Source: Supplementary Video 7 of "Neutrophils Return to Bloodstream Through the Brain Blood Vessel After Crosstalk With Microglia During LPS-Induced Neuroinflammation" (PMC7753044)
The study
The authors use two-photon intravital microscopy through a cranial window over the right hemisphere of living, anaesthetised mice to watch neutrophils and microglia in the brain during inflammation induced by lipopolysaccharide (LPS; 1.0 mg/kg intraperitoneally, daily for 2 days, with imaging 6 h after injection).

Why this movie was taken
It is part of the description of how neutrophils behave in relation to blood vessels in the inflamed brain. The mouse is LysM-GFP/+, used to visualise neutrophils (green). Blood vessels are red, from intravenously injected 70-kDa Texas Red dextran. A white line is a tracking overlay for a neutrophil, not a fluorescent signal. Single panel. The methods describe stacks with 1 µm steps to a depth of 40–50 µm, taken for 1 min. The printed clock runs from 00:00 to 50:00, read here as minutes:seconds. Scale bar 50 µm.

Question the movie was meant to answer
How do neutrophils in the inflamed brain move over time, and where are they relative to the blood vessels?

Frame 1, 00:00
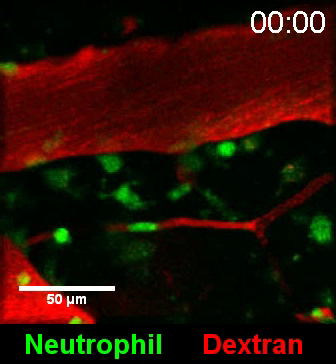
The system is the surface of an inflamed mouse brain, where blood-borne neutrophils meet the vessel wall. Dextran at 70 kDa normally stays in plasma, so it marks the lumens: a broad vessel some 55–60 µm across, part of a second large one, and a branching capillary about 5 µm wide. In a healthy brain, tight endothelial junctions and low adhesion-molecule expression keep neutrophils circulating. In other work, systemic LPS makes endothelium display selectins and ICAM-1, which slow and arrest neutrophils and can let them cross. The movie asks where these cells go from there.

Two days into LPS, many GFP-positive cells are already present. One lies within the capillary line, stretched to about 15 µm and filling the lumen, as a neutrophil must when squeezing through so narrow a tube; dextran is missing just beyond it, perhaps because plasma flow is impeded or the vessel leaves the imaged depth. Others overlap the large vessels' edges, and several round or irregular cells sit in the dextran-free space between vessels, apparently outside the blood. Dextran there remains low, so no gross leakage is evident.

LysM also labels monocytes and macrophages, so the dimmer, larger or branched cells, some with speckled inclusions, may be resident perivascular or meningeal macrophages. One frame cannot show who is moving.

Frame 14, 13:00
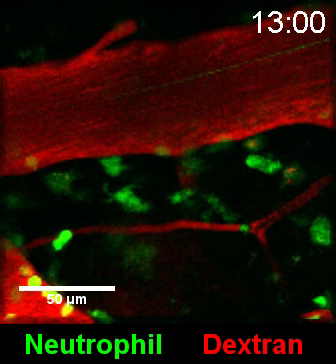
Neutrophils are now behaving in two ways: some touch the vessel wall briefly, and at least one crawls through tissue. Along the broad vessel's lower margin, GFP-positive cells come and go between minutes, with a row of them at 11:00 mostly gone by 13:00. That turnover fits rolling or short-lived adhesion, probably selectin-mediated and venular; the thin streak across the lumen is probably a free-flowing cell smeared by scanning.

Just outside that wall, the round cell polarised, put out lobes and moved about 20 µm away, roughly 1.5 µm/min net. It was already outside at 00:00, so no crossing was seen.

The capillary neutrophil slid about 30 µm toward the second large vessel by 01:00 and was gone by 02:00, when dextran filled the gap, supporting a temporary plug. At 01:00 a smaller GFP-positive body, about 5 µm long, appeared at the fork. It interrupts the dextran, so it probably sits in the lumen, and it has crept about 6 µm in the same direction. Behind it the parent capillary holds even, unchanging plasma, whereas both arms flicker from minute to minute as passing red cells would make them. Blood probably bypasses the parent capillary through the arms. The dim, branched cells barely move, as resident macrophages would.

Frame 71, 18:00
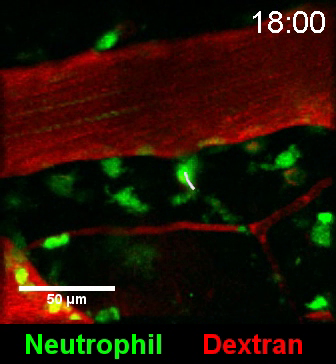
Neutrophils now appear to be moving along small side branches toward the broad vessel. At 13:00 faint dextran filled a short branch below this vessel. The tracked neutrophil came into view at the branch's far end as a blur from 14:00 to 15:00 and sharpened by 16:00, so it probably rose from greater depth. It overlapped the branch by 17:00, and by 18:00 it had advanced about 5 µm toward the junction, with faint dextran behind it. In the branch on the opposite side, another neutrophil travelled from tip to base, roughly 10 µm in that minute.

If the broad vessel is a vein, both would be heading downstream. Blood would carry free cells far faster, so if these neutrophils are in the lumen they are probably held by a tight fit, adhesion, or integrin-dependent crawling, as described in other vascular beds (PMC3603207). The branch's dextran is too faint to show whether the tracked cell displaces it, so a route alongside the branch also remains possible. Neither cell has visibly crossed a wall.

Along the broad vessel's lower margin, a cluster of neutrophils at 17:00 had thinned by 18:00, again indicating brief contacts. In the tissue, the crawling cell moved another 13 µm, trailing a thin tail, probably a stretched uropod.

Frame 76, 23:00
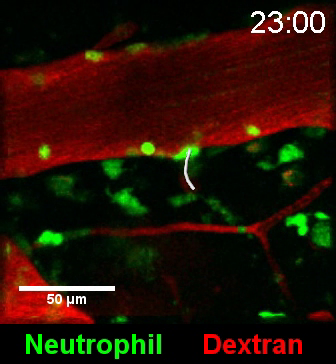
The tracked neutrophil has reached the broad vessel along the side branch, approaching the blood rather than leaving it. It covered most of the last 13 µm by 20:00, then stayed at the junction. By 23:00 it lay flattened along the wall, with faint dextran in the branch behind it. It now overlaps the dextran edge, but overlap alone does not show which side of the endothelium it is on. Staying put while neighbours turn over implies adhesion, probably through integrins. The neutrophil in the opposite branch had left its position by 19:00, and dextran filled the branch, supporting a similar route there.

In the capillary, a dim, elongated GFP-positive cell has entered from the second large vessel by 23:00, replacing dextran where it lies. It travels opposite to the neutrophil that left at the start.

Wall contacts elsewhere remain brief: the cluster in the second large vessel vanished within a minute, and rounded cells along the broad vessel change from minute to minute.

Apparently outside the vessels, a neutrophil near the capillary's right arm stretched and moved about 14 µm, mostly between 20:00 and 22:00, becoming multilobed. Another, elongated, travelled roughly 24 µm; both fit amoeboid crawling. The previously mobile cell near the broad vessel has nearly stalled.

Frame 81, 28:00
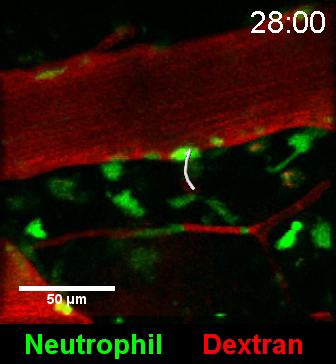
Blood-borne leukocytes now show directly how they plug and clear a capillary. An elongated, dim GFP-positive cell, about 25 µm long, advanced steadily from near the second large vessel toward the fork, its front covering roughly 50 µm at about 10 µm/min. It displaced dextran as it went, and dextran returned behind it to its earlier level, so it almost fills the lumen without blocking it permanently. It moves opposite to the neutrophil that left this capillary in the first two minutes, so either the local pressure difference has changed or the cell is crawling against it. The small GFP-positive body at the fork barely moved, so plasma between the two is probably leaking past it. Low GFP leaves open a monocyte.

The tracked neutrophil stays at the junction, now eight minutes, strengthening the case for firm adhesion, while rounded wall cells seen at 23:00 were mostly gone by 24:00.

In the tissue, one neutrophil's body moved about 8 µm toward the broad vessel, drawing out a 17 µm tail; its rear probably de-adheres slowly. The neutrophil beyond the fork became two-lobed and shifted about 8 µm. The bright cell near the capillary's far end moved off it, exposing intact lumen, so it is probably perivascular.

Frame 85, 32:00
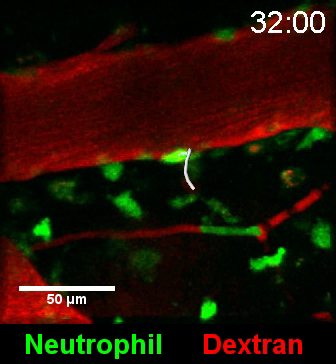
The capillary leukocyte has now reached the fork, and the branches beyond it seem to be losing fast flow. Its front advanced another 40 µm or so, again near 10 µm/min, as a rod about 30 µm long, reaching the small GFP-positive body and absorbing or masking it by 32:00. Until 28:00 the right arm was finely mottled and changed every minute, as fast red-cell traffic would make it. From 29:00 it holds bright plasma segments and dark gaps that can be followed outward at about 7 µm/min, while the lower arm fades. The gaps are probably red cells now moving slowly enough to be resolved. This suggests that even a moving plug may impair perfusion. Reduced inflow from elsewhere is also possible.

The tracked neutrophil, twelve minutes at the junction, flattened and shifted up to 5 µm along the wall, suggesting slow crawling while adherent. Another wall cell, seen at 30:00, was gone by 31:00.

In tissue, the tailed neutrophil moved about 9 µm closer to the vessel and its rear caught up roughly 20 µm, supporting delayed rear de-adhesion. The bright neutrophil beyond the fork crawled about 17 µm, reshaping each minute, while another entered from the field's edge.

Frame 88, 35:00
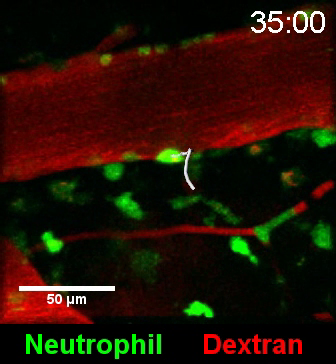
The capillary leukocyte is now negotiating the fork, apparently by testing both branches and then committing to one. It pushed a lobe into each arm at 33:00, and its rear reached the fork between 34:00 and 35:00. By 35:00 the lower lobe had shortened while the right one lengthened to about 20 µm. Retraction of one lobe as the other grows fits active crawling; in confined channels, leukocytes resolve such competing fronts through actomyosin and path resistance. Yet the plasma segments ahead step outward at about 3–8 µm/min, close to the cell's own front at about 7 µm/min, so cell and column move together and pressure may also drive them. The absorbed GFP-positive body could instead be a second cell or fragment. Dextran fills the parent capillary behind.

The tracked neutrophil rounded up and shifted only about 3 µm along the wall, still adherent after fifteen minutes. By contrast, a row of rounded cells newly lines the broad vessel's upper margin, again suggesting brief capture.

In tissue, the bright neutrophil near the fork crawled about 14 µm toward the capillary, trailing a tail, without visible entry.

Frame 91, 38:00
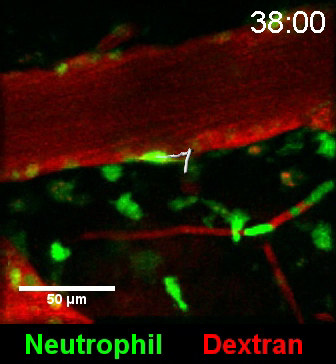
The capillary leukocyte has committed to the right arm, and plasma is returning to the other. Its lower lobe was gone by 36:00 as dextran refilled the fork. Its front kept near 8 µm/min and its rear advanced at about 4–10 µm/min, but by 38:00 a rounded body about 5 µm long trailed the rod on a thin neck. That may be a stretched rear lobe, or the small GFP-positive body from the fork, now carried along. By 38:00 dextran filled some 40 µm of the lower arm, suggesting that the block there was reversible.

The bright tissue neutrophil reached the capillary at 36:00, overlapped still-bright dextran at 37:00, and by 38:00 had most of its body on the opposite side. It is probably crossing above or below the tube. A bright rod about 15 µm long now fills the lumen beside it. As the crawling cell kept most of its size, the rod is probably a new arrival from the blood, though its point of entry was not seen.

The tracked neutrophil, still adherent, stretched and crept about 7 µm along the wall, mostly after 36:00. The upper-margin row vanished by 36:00, confirming brief capture.

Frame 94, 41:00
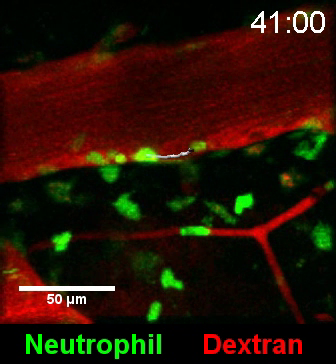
The capillary now carries leukocytes in both directions. The bright rod seen at 38:00 moved about 33 µm back along the parent capillary toward the second large vessel, at a steady 11–12 µm/min, opposite to the earlier leukocyte's course but matching the neutrophil that left at the start. That may be this capillary's usual flow direction, with the intervening leukocyte as the exception, though flow was not measured. Plasma just behind the rod is about a quarter brighter than before, and the lower arm has brightened several-fold. Slow, red-cell-poor plasma would fit. The earlier leukocyte and its trailing body have nearly left the field, and dextran refills the fork and both arms, confirming that the obstruction was reversible.

The tissue neutrophil completed its crossing. It touched the rod's outline through a stalk at 39:00, drew the stalk up by 40:00 and lay roughly 14 µm beyond the capillary on the far side. It stayed compact and full-sized, so the rod was probably a separate blood-borne cell.

The tracked neutrophil rounded up and crept about 6 µm further along the wall. Cells lining the upper margin at 40:00 were gone by 41:00, while others appeared beside the tracked cell, so only it shows sustained adhesion.

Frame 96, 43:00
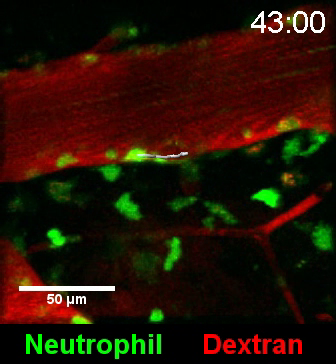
The capillary plug has cleared, and the microcirculation appears to have reset with it. The bright rod moved about 12 µm toward the second large vessel by 42:00, then was gone by 43:00, leaving only a faint GFP smear along the tube. That exit requires a sudden acceleration, which points to flow dislodging the cell rather than steady crawling. The parent capillary then dimmed to about 40% and turned mottled, as the arms were before the plugging, and the lower arm dimmed too. Probably red cells are streaming through again and displacing dextran, while a nearly static plasma column is left in the right arm; reduced filling is an alternative.

A diffuse dextran haze in the tissue around the parent capillary, building since about 30:00, has now roughly doubled or tripled, while plasma in the broad vessel and stationary GFP-positive cells stay about as bright. It may be leakage, or deeper blood out of focus.

A separate tissue neutrophil elongated to about 17 µm, and its tip reached the capillary edge without visible entry. The bright neutrophil beside the fork crawled about 13 µm toward the right arm.

At 42:00 GFP stretched from the opposite side branch into the broad vessel, supporting drainage into it. The tracked neutrophil crept about 5 µm further along the wall, still adherent.

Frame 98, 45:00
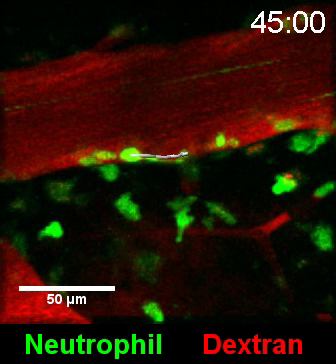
The plasma column in the right arm is not fixed but moves slowly with the blood around it. Its far end retreated toward the fork at about 9 µm/min, shortening it from roughly 34 to 16 µm, as a dextran-poor segment, probably packed red cells, took its place. Behind this segment, a GFP-positive leukocyte about 10 µm long entered the arm by 45:00. It may be the plug that sets this slow pace, with net displacement toward the fork for these two minutes, the direction the bright rod also took. The parent capillary and lower arm stay dim and mottled, as if carrying red cells again.

In the tissue, the elongated neutrophil moved its body about 19 µm, carrying it past the capillary and leaving a thin tail across it. It probably passed over or under the tube. The bright neutrophil near the fork turned away from the capillary and crawled about 12 µm to overlap a speckled, probable macrophage; contact is plausible but unproven.

The tracked neutrophil rounded up and crept only about 3 µm, while neighbouring wall cells again turned over.

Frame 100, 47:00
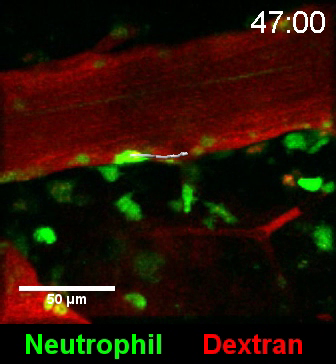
Net movement in the right arm has reversed. The plasma column pushed back outward, lengthening from about 16 to 22 µm, mostly by 46:00, and the leukocyte beyond it backed a few micrometres toward the field's edge in that first minute. Moving together, they suggest a weak pressure difference that changed sign, though backward crawling by the leukocyte could contribute. The parent capillary and lower arm did not change with it, so the right arm behaves like a slow side limb beside them.

In the tissue, the neutrophil that had passed the capillary pulled in its tail, its rear advancing about 15 µm, and by 47:00 it was a rod aligned with the side branch the tracked cell once used. It may simply overlie that branch; re-entry is unproven. The bright neutrophil left the speckled macrophage, moving about 14 µm; the speckles stayed behind, so the encounter was brief.

The tracked neutrophil spread to about 17 µm along the wall with little net movement, still adherent while neighbours turned over.

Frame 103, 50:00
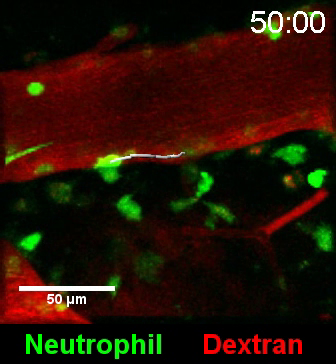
The tracked neutrophil is still crawling while adherent, having advanced another 10 µm or so along the vessel wall, at about 3–5 µm/min. Such slow, persistent travel fits integrin-dependent intraluminal crawling, although the wall itself is not marked. It now overlaps a neutrophil just outside the wall, but that cell was already there at 47:00, so this is not evidence of crossing. Lower-margin cells crowded the wall at 48:00 and had largely gone by 50:00, again showing transient contact; a bright round cell appeared in the lumen by 50:00.

In the right arm, plasma advanced outward for three minutes at roughly 5 µm/min, extending the column from 22 to 38 µm, while the leukocyte ahead faded at the field's edge. The outward displacement is therefore sustained, though crawling by that leukocyte could contribute. The parent capillary and lower arm stay dim, and the patchy dextran haze around the parent capillary persists at its highest level, as slow leakage or deeper, unfocused blood would give.

In tissue, the rod-shaped neutrophil bent and moved about 10 µm away from the side branch, arguing against re-entry. Another crept about 8 µm toward the second large vessel without entering. Overall, neutrophils occupy both blood and tissue, but no wall crossing was clearly seen.

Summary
In LPS-inflamed brain, neutrophils and probably other LysM-positive leukocytes occupy blood and tissue from the start, and their behaviour depends on where they are. Along the broad vessel, most wall contacts last a minute or two, consistent with rolling or brief adhesion. The tracked neutrophil differs. It came into focus at 14:00–16:00, moved along what appears to be a small side branch to the broad vessel by 20:00, then stayed adherent to 50:00, creeping roughly 40 µm along the wall, probably by integrin-dependent crawling.

In the capillary, cells nearly fill the lumen. One left toward the second large vessel by 02:00, and a small GFP-positive body stayed at the fork. A leukocyte then advanced the other way at about 10 µm/min from 23:00 to 32:00, pushed lobes into both arms at 33:00–35:00, and took the right arm by 38:00, with a small body trailing it. A rod moved back along the parent capillary and vanished by 43:00. Afterwards the parent capillary and lower arm turned dim and mottled, while the right arm held a plasma column that moved back and forth.

In tissue, neutrophils crawled intermittently, reshaping and trailing tails; two passed over or under the capillary. Branched and speckled cells, probably macrophages, stayed put.

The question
The movie answers partly. It shows clearly that neutrophils move in distinct ways: brief wall contact (23:00, 35:00 and their turnover), sustained crawling along the vessel edge (23:00–50:00), squeezing through capillaries (23:00–38:00) and apparent crawling in tissue (35:00–50:00). The tracked cell moved toward the broad vessel, not away from it. Whether it returned from tissue to blood is unresolved. Faint dextran in its path (00:00, 23:00) is compatible with an intraluminal side branch, but is too weak to show whether the cell displaced it, so perivascular travel followed by reverse crossing remains possible. A companion movie of this study labels a similar approach as reverse transendothelial migration. No outward crossing was clearly seen. Without an endothelial wall marker or depth view, overlap cannot prove position. The study's separate control movie shows far fewer GFP-positive cells after PBS than after LPS, which links the cells' abundance to LPS but not each behaviour seen here.

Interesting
First, capillary leukocytes may disturb local perfusion. From 00:00 to 28:00 the parent capillary held unchanging plasma while both arms flickered as if carrying red cells; after 43:00 the parent flickered and the right arm held plasma. The stalled segment seems to have switched as plugs moved. I am fairly confident of the association, less so that plugging caused it. Line-scan red-cell velocity before, during and after plugging, with neutrophil depletion, would test this.

Second, the tracked neutrophil's approach to the broad vessel could mean drainage through a side branch or re-entry from tissue. I slightly favour the branch, because another cell stretched from the opposite branch into the same vessel at 42:00. Labelling endothelium and basement membrane, with depth reconstructions or photoconversion of tissue neutrophils, would separate them; blocking LFA-1 or Mac-1 would test whether integrins drive the later crawl.

Third, dextran signal builds up outside the plasma. A speckled, stationary cell near the right arm roughly doubled its dextran-channel signal between 00:00 and 50:00 while its GFP held steady over most of that time, so focus is an unlikely cause. Perivascular macrophages do take up dextran supplied through the cerebrospinal fluid (PMC9712536). A patchy haze also rose around the parent capillary from about 30:00, although plasma signal in the broad vessel did not. Slow leakage could feed both, but deeper blood coming into the imaged volume could explain the haze; confidence is moderate for uptake and low for leakage. Imaging before dextran, with CD206 labelling, full depth stacks and tracers of two sizes, would test this.

